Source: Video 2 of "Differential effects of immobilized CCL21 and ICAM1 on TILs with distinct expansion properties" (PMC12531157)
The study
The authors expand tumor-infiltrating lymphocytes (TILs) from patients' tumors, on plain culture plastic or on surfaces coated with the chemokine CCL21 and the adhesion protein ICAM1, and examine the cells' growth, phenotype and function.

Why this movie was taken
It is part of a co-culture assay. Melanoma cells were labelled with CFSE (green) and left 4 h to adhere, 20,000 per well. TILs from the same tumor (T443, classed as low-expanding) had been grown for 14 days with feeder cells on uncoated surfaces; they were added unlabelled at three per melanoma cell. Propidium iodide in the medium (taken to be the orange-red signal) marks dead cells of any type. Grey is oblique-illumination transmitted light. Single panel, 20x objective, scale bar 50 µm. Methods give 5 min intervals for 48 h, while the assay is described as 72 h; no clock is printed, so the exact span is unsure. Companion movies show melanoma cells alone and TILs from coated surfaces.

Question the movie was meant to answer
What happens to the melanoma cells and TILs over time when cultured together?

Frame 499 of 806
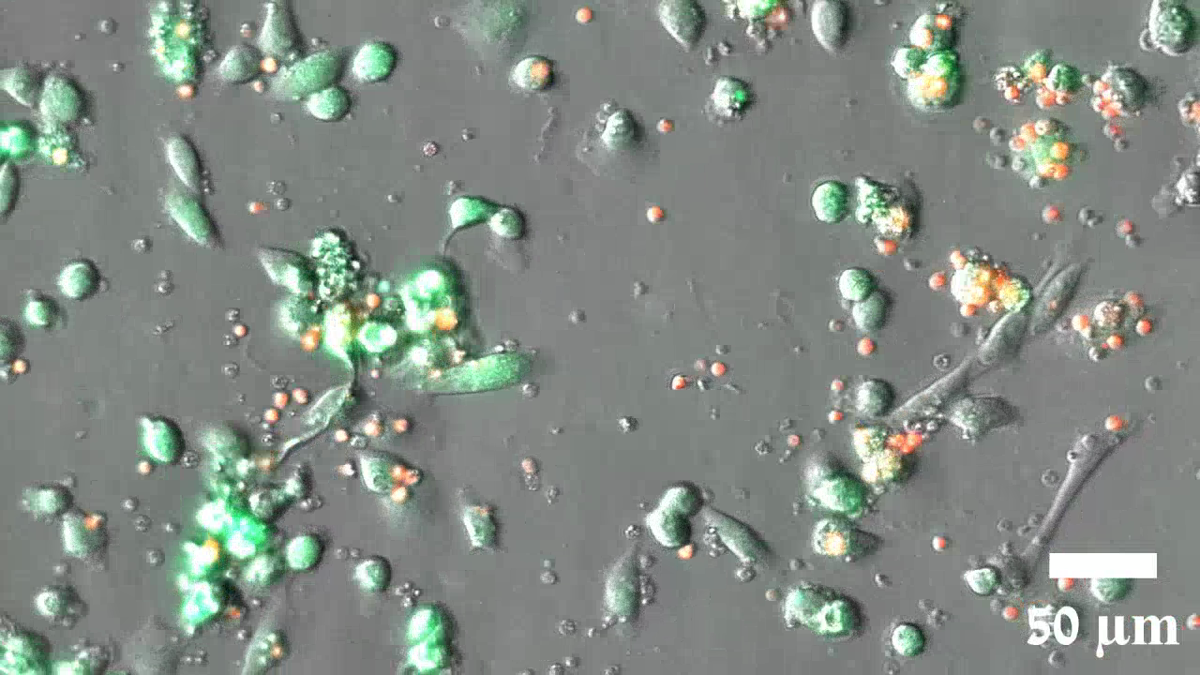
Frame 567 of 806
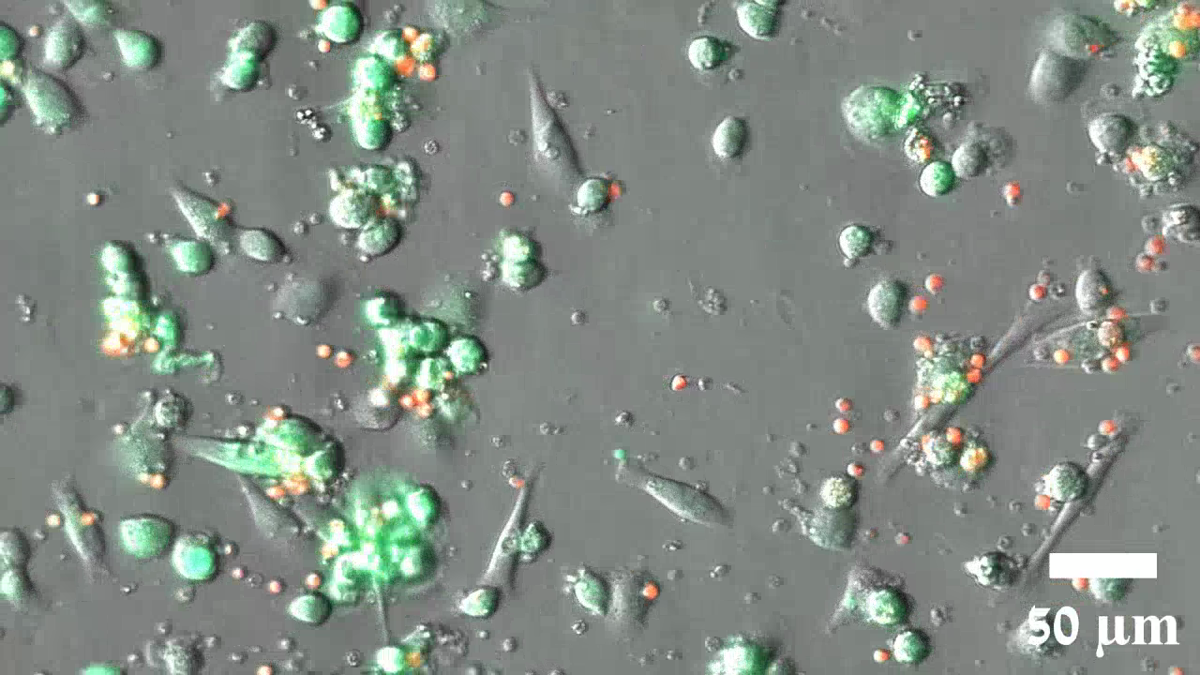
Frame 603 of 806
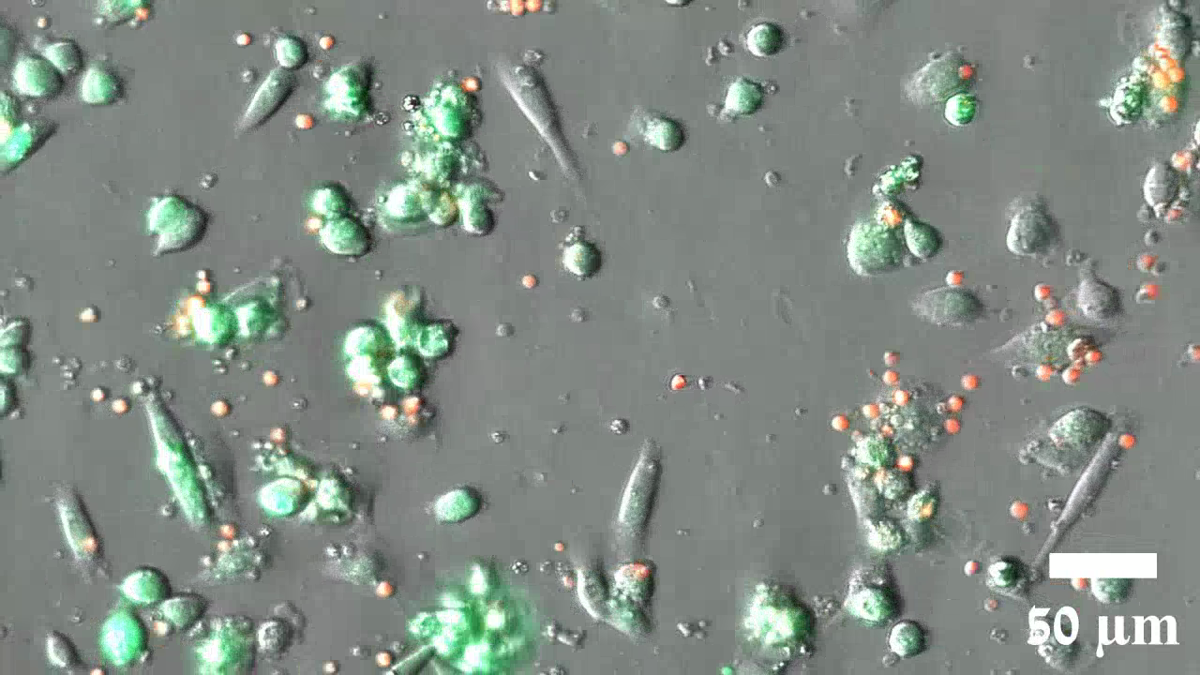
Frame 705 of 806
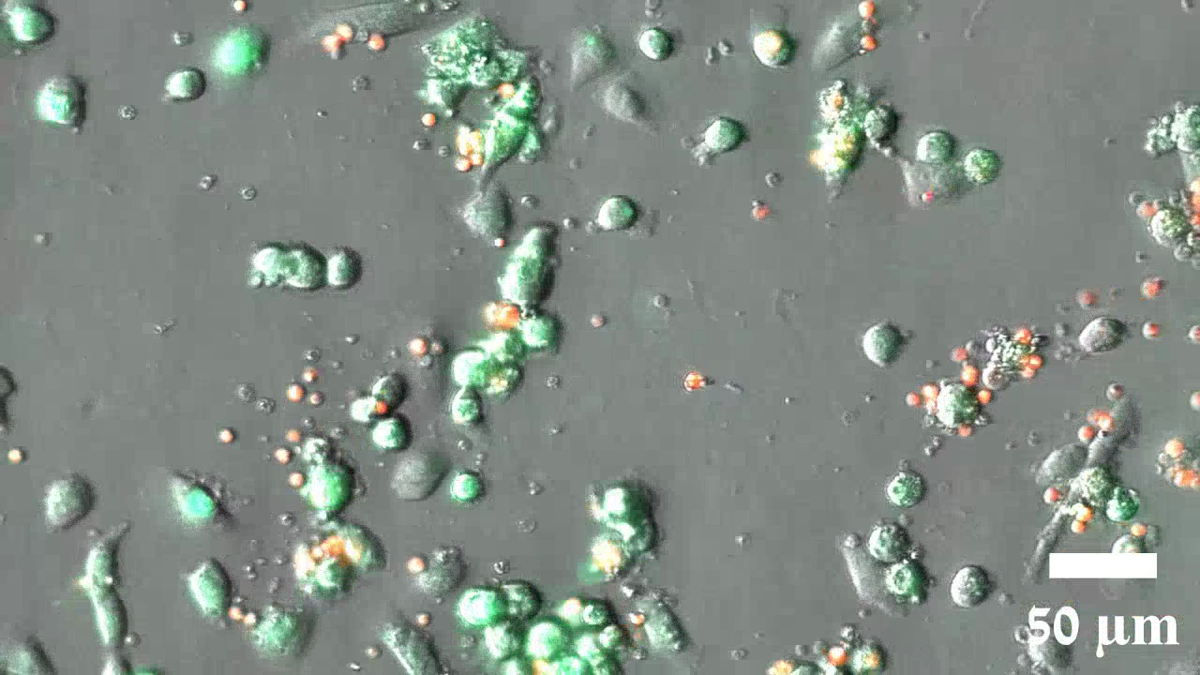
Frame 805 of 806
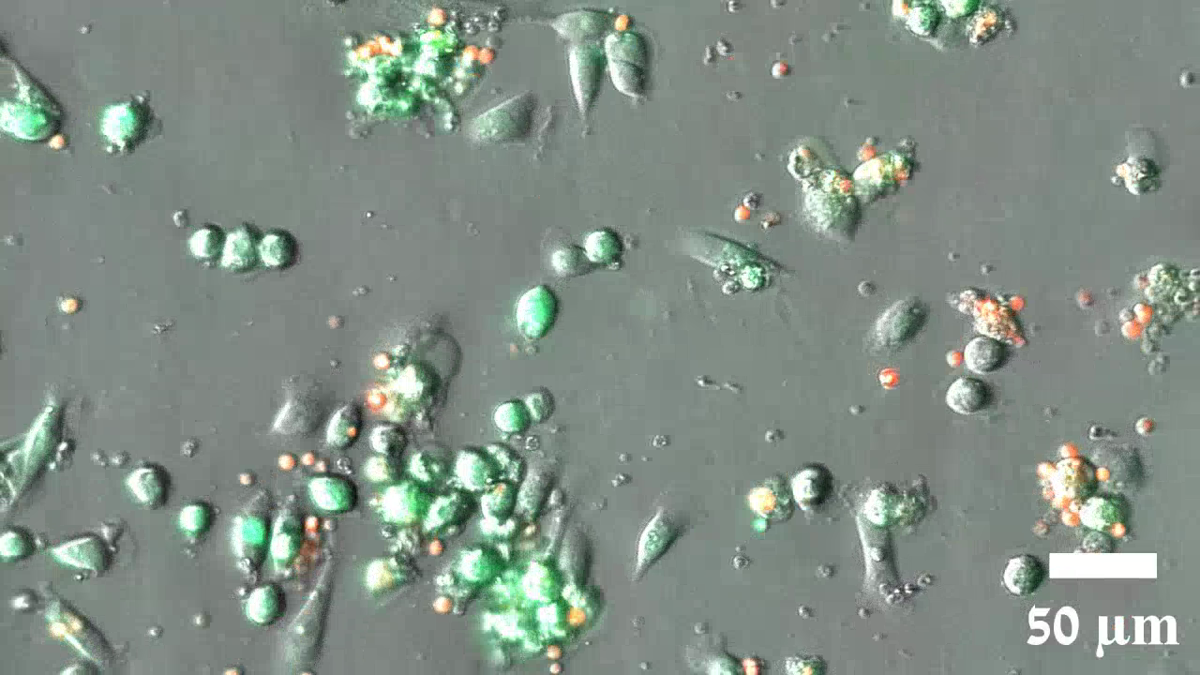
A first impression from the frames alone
Nucleus-sized, intensely CFSE-positive body inside a dim melanoma cell: possible cell-in-cell structure. The frames show a spread, CFSE-poor cell body holding one compact, sharply bounded CFSE-bright body, roughly 10-15 µm across and often eccentric. It is clearest at 690-736, when the cell is triangular with thin edges. Neighbours that have faded by then do not show equally bright nuclei, and the notes do not mention this structure. Entosis or cannibalism, in which a bright, little-divided cell sits inside a dim one, would give this look. So could CFSE retained on nuclear proteins, simple thickness over the nucleus, or a bright cell lying on a flat one. It also bears on CFSE dilution scoring, because one object would carry two label levels.

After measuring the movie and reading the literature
Melanoma cells with a bright, dye-filled, nucleus-sized body
Three melanoma cells in this movie each hold one very bright, nucleus-sized spot of green dye in a dimmer cell body; it is probably the cell's own nucleus rather than a swallowed cell, but without a nuclear stain this is not proven.

What could not be tested comes first. There is no nuclear stain, membrane dye or z-stack, and Supplementary Figure 5, the one figure of this assay, could not be seen as an image. Whether the bright body is a nucleus or a swallowed cell is therefore inferred.

The body itself is real. One melanoma cell carries it from frame 505 to 805, at least 25 hours at 5 minutes per frame, and probably from about frame 365, with a stretch inside the aggregate where identity is less sure. It is about 10-13 um across. Green is clipped over it, which explains its turquoise colour, so I used blue minus red: 71-84 units in the body against 7-13 in the brighter part of the ring around it in most isolated frames. That ring partly leaves the cell, so I claim only a several-fold difference.

Three cells in this movie show it. A compactness rule gave 18 hits in 3,726 detections, 12 of them from these three cells, and none of 497 in frames 1-100. The melanoma-alone control, Movie 1, has a look-alike at frames 41 and 101, perhaps one cell, not tracked. So the look does not need TILs. No convincing case was found in Movies 3-6, making 1 of 5.

The likeliest reading, at about 70%, is the cell's own nucleus. In the tracked cell the bright outline falls on a rounded area with internal spots in the red, transmitted-light channel. The body takes up no propidium iodide and lasts for many hours, and no engulfment was seen. CFSE is known to label cytoplasm and nucleus.

Several results go against this. Roughly three dim flat neighbours show neither a bright nucleus nor a clear nucleus in the red view, so failing to see a second nucleus in the host is weak evidence. In the other two cells the outline fits the texture poorly. Curved lines beside the body at 387-391, 525-541 and 765-769 could be a vacuole edge. Cell-in-cell thus keeps about 20%; melanoma cells do form such structures with autologous TILs (PMC9489212).

Why a nucleus should stay bright was not tested. Long-lived nuclear proteins in an undivided cell is a conjecture; division was not seen but could be missed in the aggregate. The text read in the source paper treats these movies only as killing assays. The practical point is small: in these few cells, CFSE brightness depends on where it is measured.

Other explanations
Cell-in-cell, about 20%. For: two label levels in one outline, the arcs, no bright nucleus in dim neighbours, and published induction in melanoma by autologous TILs. Against: no entry or release seen, internal nuclear-like texture in the tracked cell, little change over at least 25 h, a look-alike without TILs. The last does not exclude it, since entosis needs no T cell (general knowledge).
Bright cell or debris lying on a flat cell, about 6%. Against: stays within the host through migration, rounding and spreading for 300 frames.
Thickness over the nucleus, about 3%. Against: persists when the host is flat, absent in roughly 3 flat neighbours.
Display or compression alone, about 1%: clipping explains the turquoise hue, but blue minus red is also compact.

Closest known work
Nearest opened: PMC9489212, melanoma cells form transient cell-in-cell structures with autologous TILs. Same cells and setting; differs in clusters of several nuclei under one membrane, shown by confocal and electron microscopy. Here there is one body, no entry seen, and a look-alike without TILs.
PMC6446909 (opened): CFSE labels both cytoplasm and nucleus and is well retained. Same dye; lymphocytes by flow cytometry.
Not opened, titles/openings only: PMC3262798, PMC6267670, PMC4172864, PMC3759284, on label retention or uneven CFSE division.
Left as new: only the description of a body several-fold brighter than its cell, in 3 melanoma cells over many hours. My searches were limited and do not show that it is unreported.

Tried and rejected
A third fluorophore: the hue arises where green is clipped, so none is needed. A tenfold nucleus-to-cytoplasm ratio: dropped, because the ring includes background and the body is clipped. Automatic counts across movies as a rate: dropped, many hits in Movies 4-6 are debris, fragments or small bright cells. Label decay of the body: not measurable near the display ceiling. Origin before about frame 365: not traceable in the aggregate.

